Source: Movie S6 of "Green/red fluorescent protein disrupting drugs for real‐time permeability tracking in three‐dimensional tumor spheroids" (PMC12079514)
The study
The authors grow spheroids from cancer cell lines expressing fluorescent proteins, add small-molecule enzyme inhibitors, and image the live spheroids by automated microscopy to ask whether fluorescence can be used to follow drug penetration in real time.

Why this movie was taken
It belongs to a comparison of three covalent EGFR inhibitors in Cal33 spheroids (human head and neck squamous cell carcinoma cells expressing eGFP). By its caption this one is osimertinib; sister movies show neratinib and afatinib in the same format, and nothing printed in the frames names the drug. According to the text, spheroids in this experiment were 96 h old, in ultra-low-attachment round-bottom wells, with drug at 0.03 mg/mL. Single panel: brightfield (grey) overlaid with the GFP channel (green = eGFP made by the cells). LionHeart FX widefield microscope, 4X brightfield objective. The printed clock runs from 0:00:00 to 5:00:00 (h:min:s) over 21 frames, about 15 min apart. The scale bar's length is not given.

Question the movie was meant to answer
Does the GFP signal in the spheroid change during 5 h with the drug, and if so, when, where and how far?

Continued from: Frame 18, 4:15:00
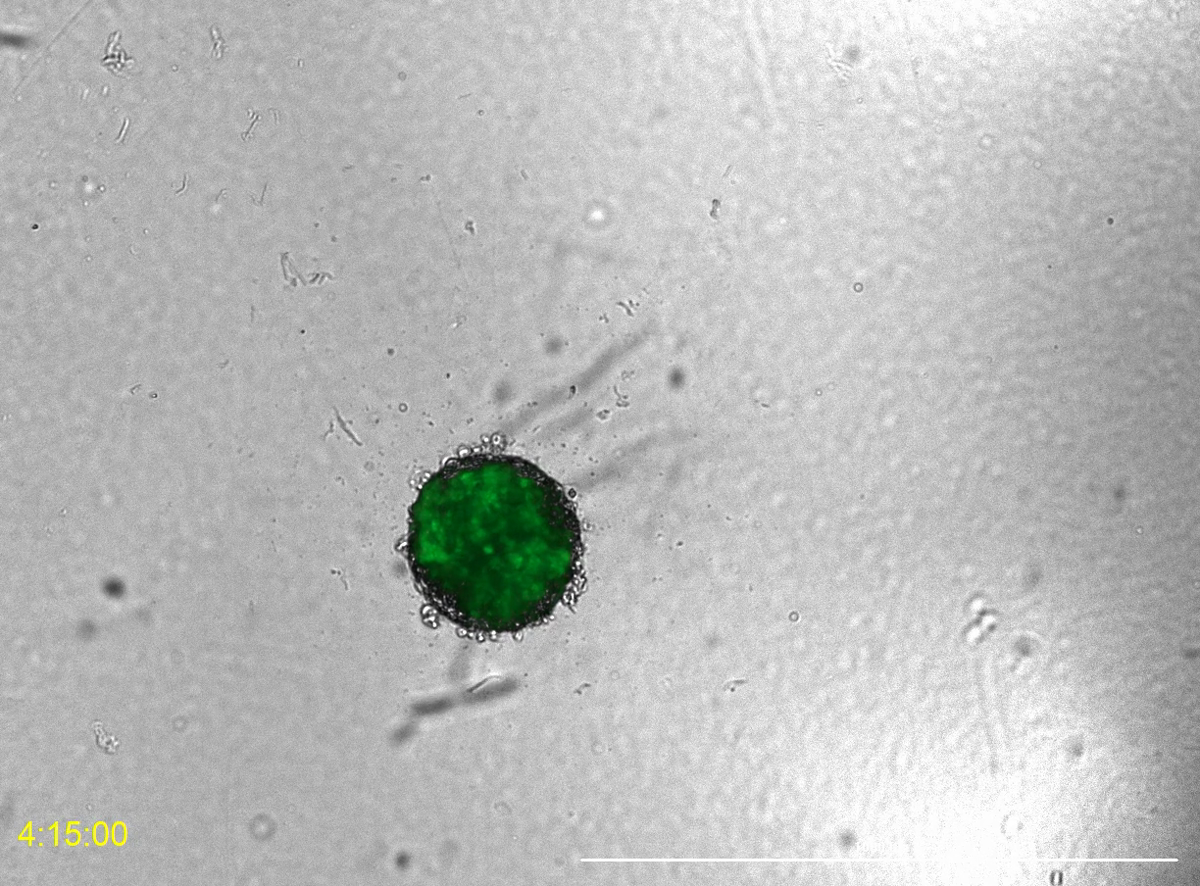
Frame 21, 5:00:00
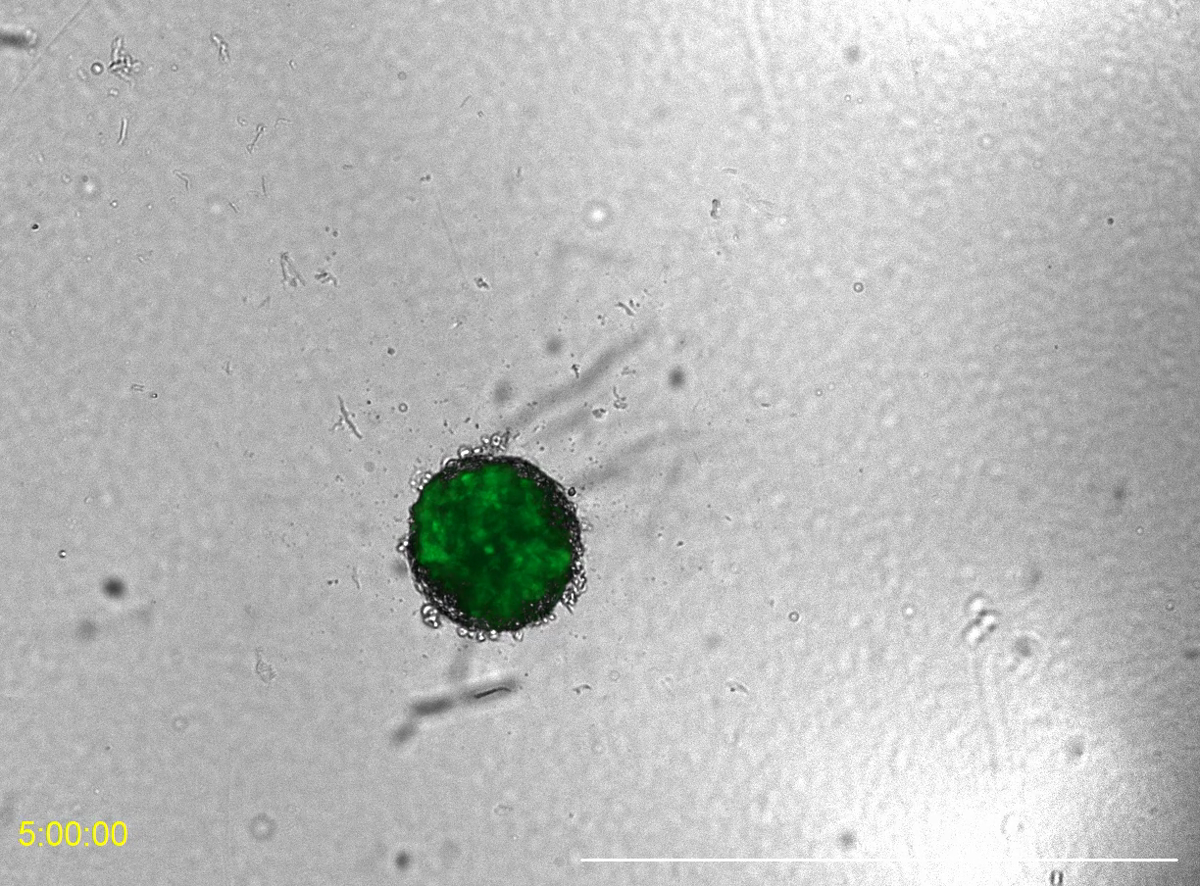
The spheroid ends the recording still losing eGFP slowly, with its contraction nearly finished. From 4:15 to 5:00 the summed signal drops by about 8% and the diameter by under 1%. More cells fail one by one: one bright spot dims by about a quarter between 4:15 and 4:30, and another does so between 4:30 and 4:45, while most clusters keep their positions and fade only slightly. The dark, granular arcs do not clearly thicken. The attached round cells stay put, so adhesion has outlasted much of the eGFP loss.

Over five hours the summed signal has fallen to about 40% of its start, with three quarters of that loss in the first two hours. The loss is deepest in the dark arcs at the surface, but elsewhere the middle of the projection dims at least as much as the edge, and no front sweeps inward. The interior dimmed but never went dark. The cells that remain bright are probably shielded, more resistant, or injured without leaking their protein; continued drug entry that leaves eGFP untouched would look the same. Without an untreated spheroid or a direct drug signal, this movie alone cannot assign the loss to osimertinib or map its penetration depth.

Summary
Cal33 cells hold together as an avascular spheroid, about 0.3 mm wide, so drug must enter through the outer cells. At 0:00 the spheroid is compact and its cells fluoresce across the projection. By 0:15 it has swollen by about 7% in diameter and looks dimmer, but its summed eGFP is almost unchanged, so spreading, perhaps with a focus shift, explains most of that step. From 0:30 to 2:00 the cells lose eGFP in earnest: patches of the surface turn dark and granular, while the interior dims and becomes mottled. This fits membrane injury or quenching in some cells, with others retaining protein. Swelling peaks near 1:15, at about 12%; the spheroid then contracts slowly, ending about 4% wider than it began. After 2:00 the loss slows but does not stop, and from about 3:00 a few bright clusters fade one after another. The cells still cohere at the end, and the interior still fluoresces. Persistent eGFP shows retained protein, not necessarily healthy cells.

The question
Yes, the eGFP signal changes. Summed over the spheroid it stands at about 99% of its start at 0:15, 78% at 1:00, 56% at 2:00 and 41% at 5:00, in displayed brightness that may not be strictly linear. The steepest loss is from 0:30 to 1:30. It spans the whole projection and is deepest in dark surface arcs, up to a fifth or so of the radius thick, that never close into a shell. Elsewhere the middle dims at least as much as the edge, so a thin surface layer alone cannot account for it. No even front sweeps inward, although the same format does show one in the neratinib sister movie. The afatinib spheroid keeps its central brightness until about 1:30 and then loses nearly all of it, so routine photobleaching is not the main cause here. Both sister spheroids lose nearly all their signal, while this one keeps about 40%. Widefield summing hides true depth, denser tissue may block light, and no untreated spheroid is shown. The movie therefore cannot equate eGFP loss with osimertinib penetration.

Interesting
First, the spheroid swells within 15 minutes, then contracts from about 1:30. Spheroids given the other two inhibitors also swell in the first interval, so handling, warming or medium is a likelier trigger than this drug. I am fairly sure of the size change, but not the cause. Vehicle controls, osmolarity changes, actomyosin inhibition and three-dimensional volume imaging would separate these.

Second, interior clusters keep brighter eGFP in nearly fixed relative positions, yet some fail abruptly: one fades by almost half between 3:00 and 3:45, and others lose about a quarter in a single 15-minute step while most clusters hold. Cells may differ in expression, packing or resistance, and leakage from single cells would explain the sudden losses. I am confident in the pattern, less so in the cause. Light-sheet imaging with a second, pH-insensitive protein and a membrane-impermeant death dye would test it.

Third, the surface deteriorates in arcs while the spheroid and most attached round cells stay together. Junctions or matrix may outlast membrane integrity, though cell death in the arcs is unproven. I am moderately sure. E-cadherin and caspase imaging, a death dye and gentle mechanical dispersal would test it, beside a lower, EGFR-selective dose.

